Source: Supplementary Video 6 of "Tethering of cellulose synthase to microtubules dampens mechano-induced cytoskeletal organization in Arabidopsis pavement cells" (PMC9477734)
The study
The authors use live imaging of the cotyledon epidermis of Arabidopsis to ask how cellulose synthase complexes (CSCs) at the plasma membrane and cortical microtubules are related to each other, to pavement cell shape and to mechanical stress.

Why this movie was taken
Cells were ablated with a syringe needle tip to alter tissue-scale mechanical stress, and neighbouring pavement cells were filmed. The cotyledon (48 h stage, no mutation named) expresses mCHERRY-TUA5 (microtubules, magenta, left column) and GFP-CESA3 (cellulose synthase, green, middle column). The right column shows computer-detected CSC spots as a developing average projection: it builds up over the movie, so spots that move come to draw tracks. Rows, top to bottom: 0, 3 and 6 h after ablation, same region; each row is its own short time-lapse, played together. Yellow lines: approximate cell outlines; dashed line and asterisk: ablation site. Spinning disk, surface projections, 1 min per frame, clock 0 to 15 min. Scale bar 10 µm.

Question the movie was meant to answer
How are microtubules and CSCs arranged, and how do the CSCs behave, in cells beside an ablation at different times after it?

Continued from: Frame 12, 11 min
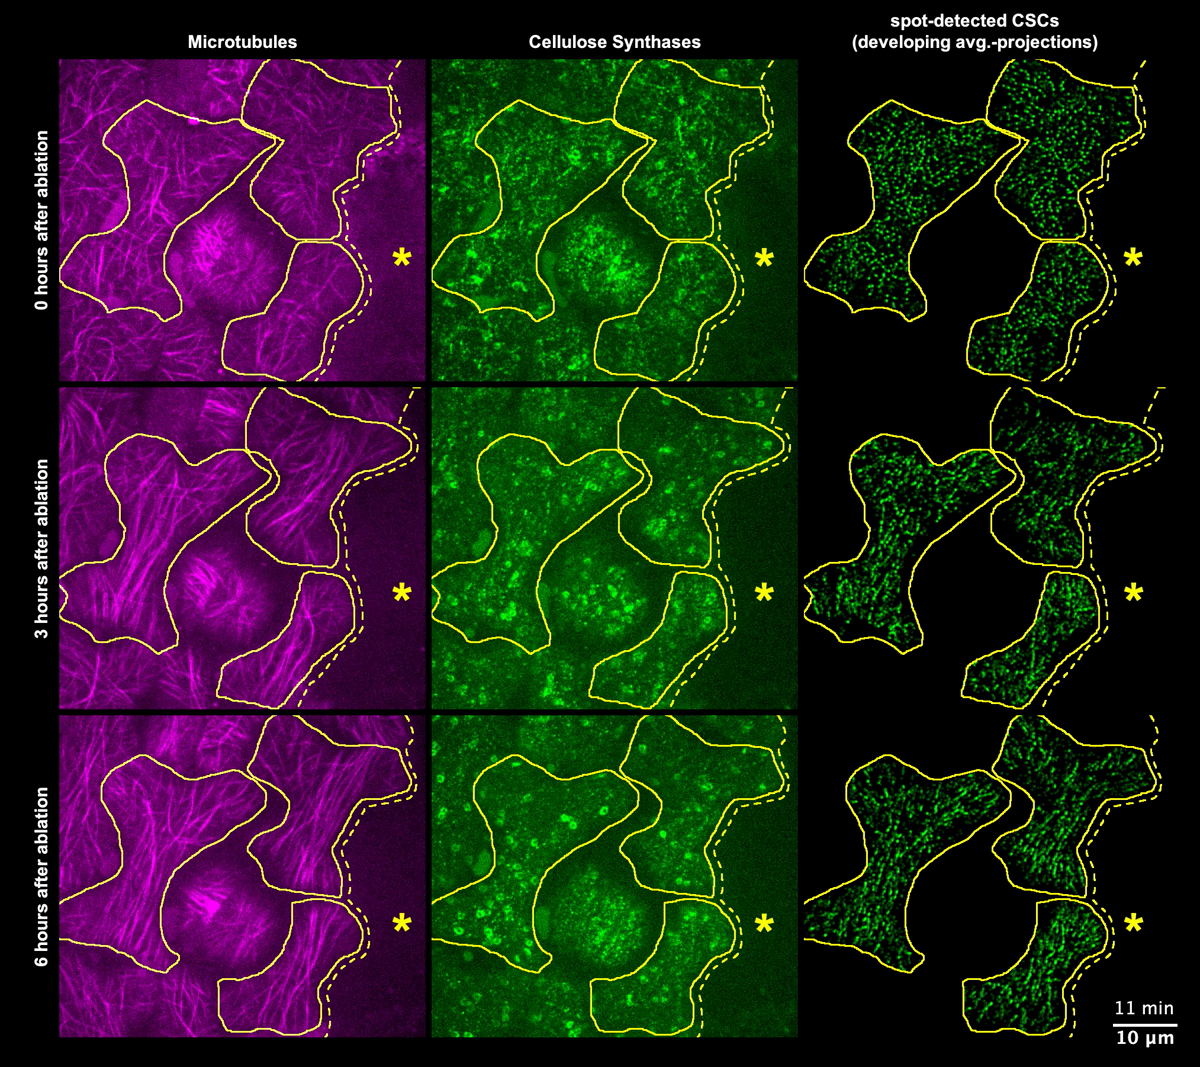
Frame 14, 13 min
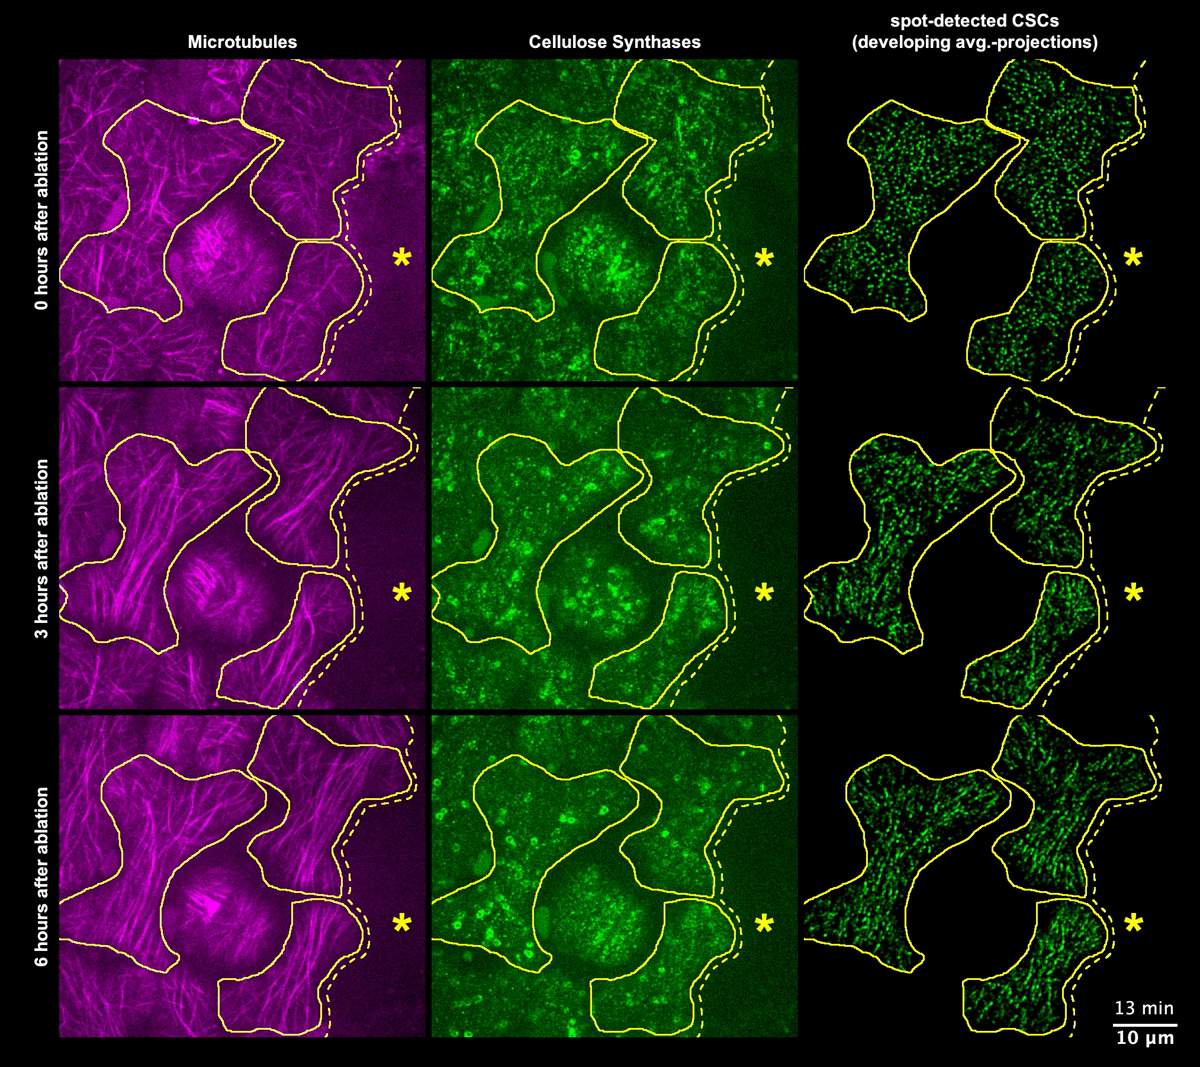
The CSCs at 3 and 6 h creep on, but too slowly for two minutes to add much path: at some 40 to 75 nm per minute each advances only about 0.1 to 0.15 µm. Their paths still become slightly better ordered along the bundles at both times. At 0 h the same puncta remain in place, so the dotted pattern there comes from stalled complexes, not from crossing tracks that blur together or from complexes that move but soon disappear. Many stalled complexes stay at the membrane, which argues against their wholesale internalisation soon after wounding. The microtubule arrays keep their orientation.

CESA3-carrying bodies at 0 h also change little now. The rounded cell keeps most of its fine puncta and bright central patch, with a ring-like body appearing at one side, while the rounded cell at 3 h still exchanges and rearranges its rings. Organelle transport thus appears quieter beside the fresh wound in these recordings, as well as CSC movement.

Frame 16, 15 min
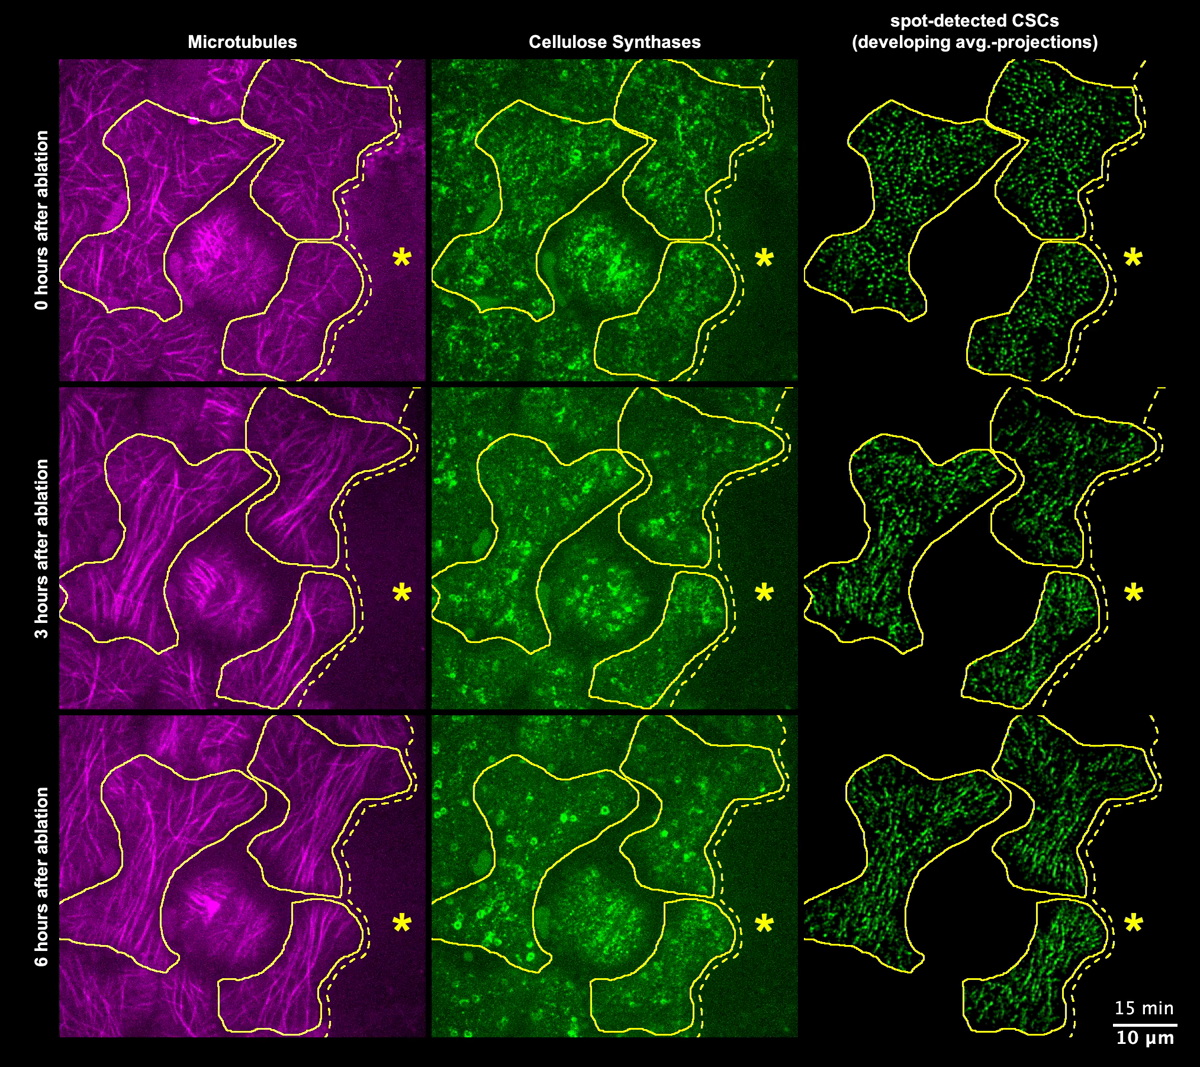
The CSCs at 3 and 6 h still creep along the membrane in the final two minutes, at roughly 50 to 70 nm per minute, and the microtubule arrays hold their course, so each recording ends as a nearly fixed map of where complexes have travelled. At 0 h most CESA3 puncta seen at 3 min are still in the same places, leaving dots over a mixed microtubule mesh. At 3 h microtubules are strongly bundled and CSC paths run within about 12 degrees of them, and at 6 h the paths are longer and more uniform and follow the bends of the inner cell. CSC movement therefore halts beside the fresh wound and is found restored, along the reorganised array, by 3 h. The movie cannot say whether microtubules turn before CSCs restart, because neither is filmed between 0 and 3 h, and stress itself is not measured.

In the rounded cell, the 0 h pattern of CESA3 puncta and bodies stays largely in place, whereas at 3 h its rings keep rearranging, as expected if organelle transport is more active by then.

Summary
Pavement cells resist turgor by laying cellulose into their outer walls. CSCs move through the plasma membrane as they synthesise it, and other work shows that cortical microtubules can guide them. At 0 h after ablation, the neighbours hold a fine microtubule mesh of mixed orientation. By 3 h they have thick, roughly parallel bundles running broadly along the wound edge, including one cell back, and at 6 h this order persists.

Within each 15 min recording the arrays barely turn, so reorientation belongs to the hours between rows. CSC movement differs between rows. At 0 h puncta shift less than 0.2 µm in the first three minutes, then stay in place to the end. At 3 and 6 h they move about 100 nm per minute at first and 40 to 75 later, drawing dashes that run with the bundles by about 7 min and follow bends in the inner cell by 11 min. CESA3-carrying rings, probably Golgi, regroup much faster than the membrane CSCs at 3 and 6 h, and become quieter at 0 h.

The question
The movie largely answers it. Microtubule arrangement is clear in any frame: mixed at 0 h, strongly aligned along the wound edge at 3 and 6 h. CSC behaviour is best read from 3 to 15 min: stalled dots at 0 h, moving complexes with paths along the bundles at 3 h, and longer, more uniform paths at 6 h. Just after wounding CSCs thus stop, and by 3 h they move again along the reorganised microtubules, as expected if microtubules guide renewed synthesis. The movie does not show when CSCs restart, whether microtubules turn first, nor that CSCs need them, because it has three snapshots beside one wound, no unablated control in the same movie, no microtubule removal and no stress measurement.

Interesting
First, ablation appears to halt CSCs without clearing them: at 0 h the same puncta persist for many minutes, and detected spots are about 50 percent denser than at 3 and 6 h. An intact cell filmed in the same study shows moving CSCs. A sudden change in tension, or a wound signal, may block synthesis. Confidence is high that they stop here, low for the cause; filming before, during and for an hour after ablation would time stop and restart, and changing tension without wounding would separate the causes.

Second, the rounded cell, probably of the stomatal lineage, never adopts the lengthwise wound-edge array of its neighbours and keeps a bright central patch of microtubules. Its identity or curved shape may override tissue stress; most guard cells beside a cotyledon cut also keep their transverse arrays [PMC3985187]. Confidence is moderate for the difference, low for the cause; a lineage marker and ablations beside many such cells would help.

Third, CSCs at 3 and 6 h move more slowly than the roughly 190 nm per minute reported in unwounded young cotyledon cells [PMC10043484], and they slow within each recording. Recovery may be incomplete, or imaging may slow them. My speeds are population averages that include still complexes. Confidence is low; matched unablated recordings and tracking of single CSCs would test it.

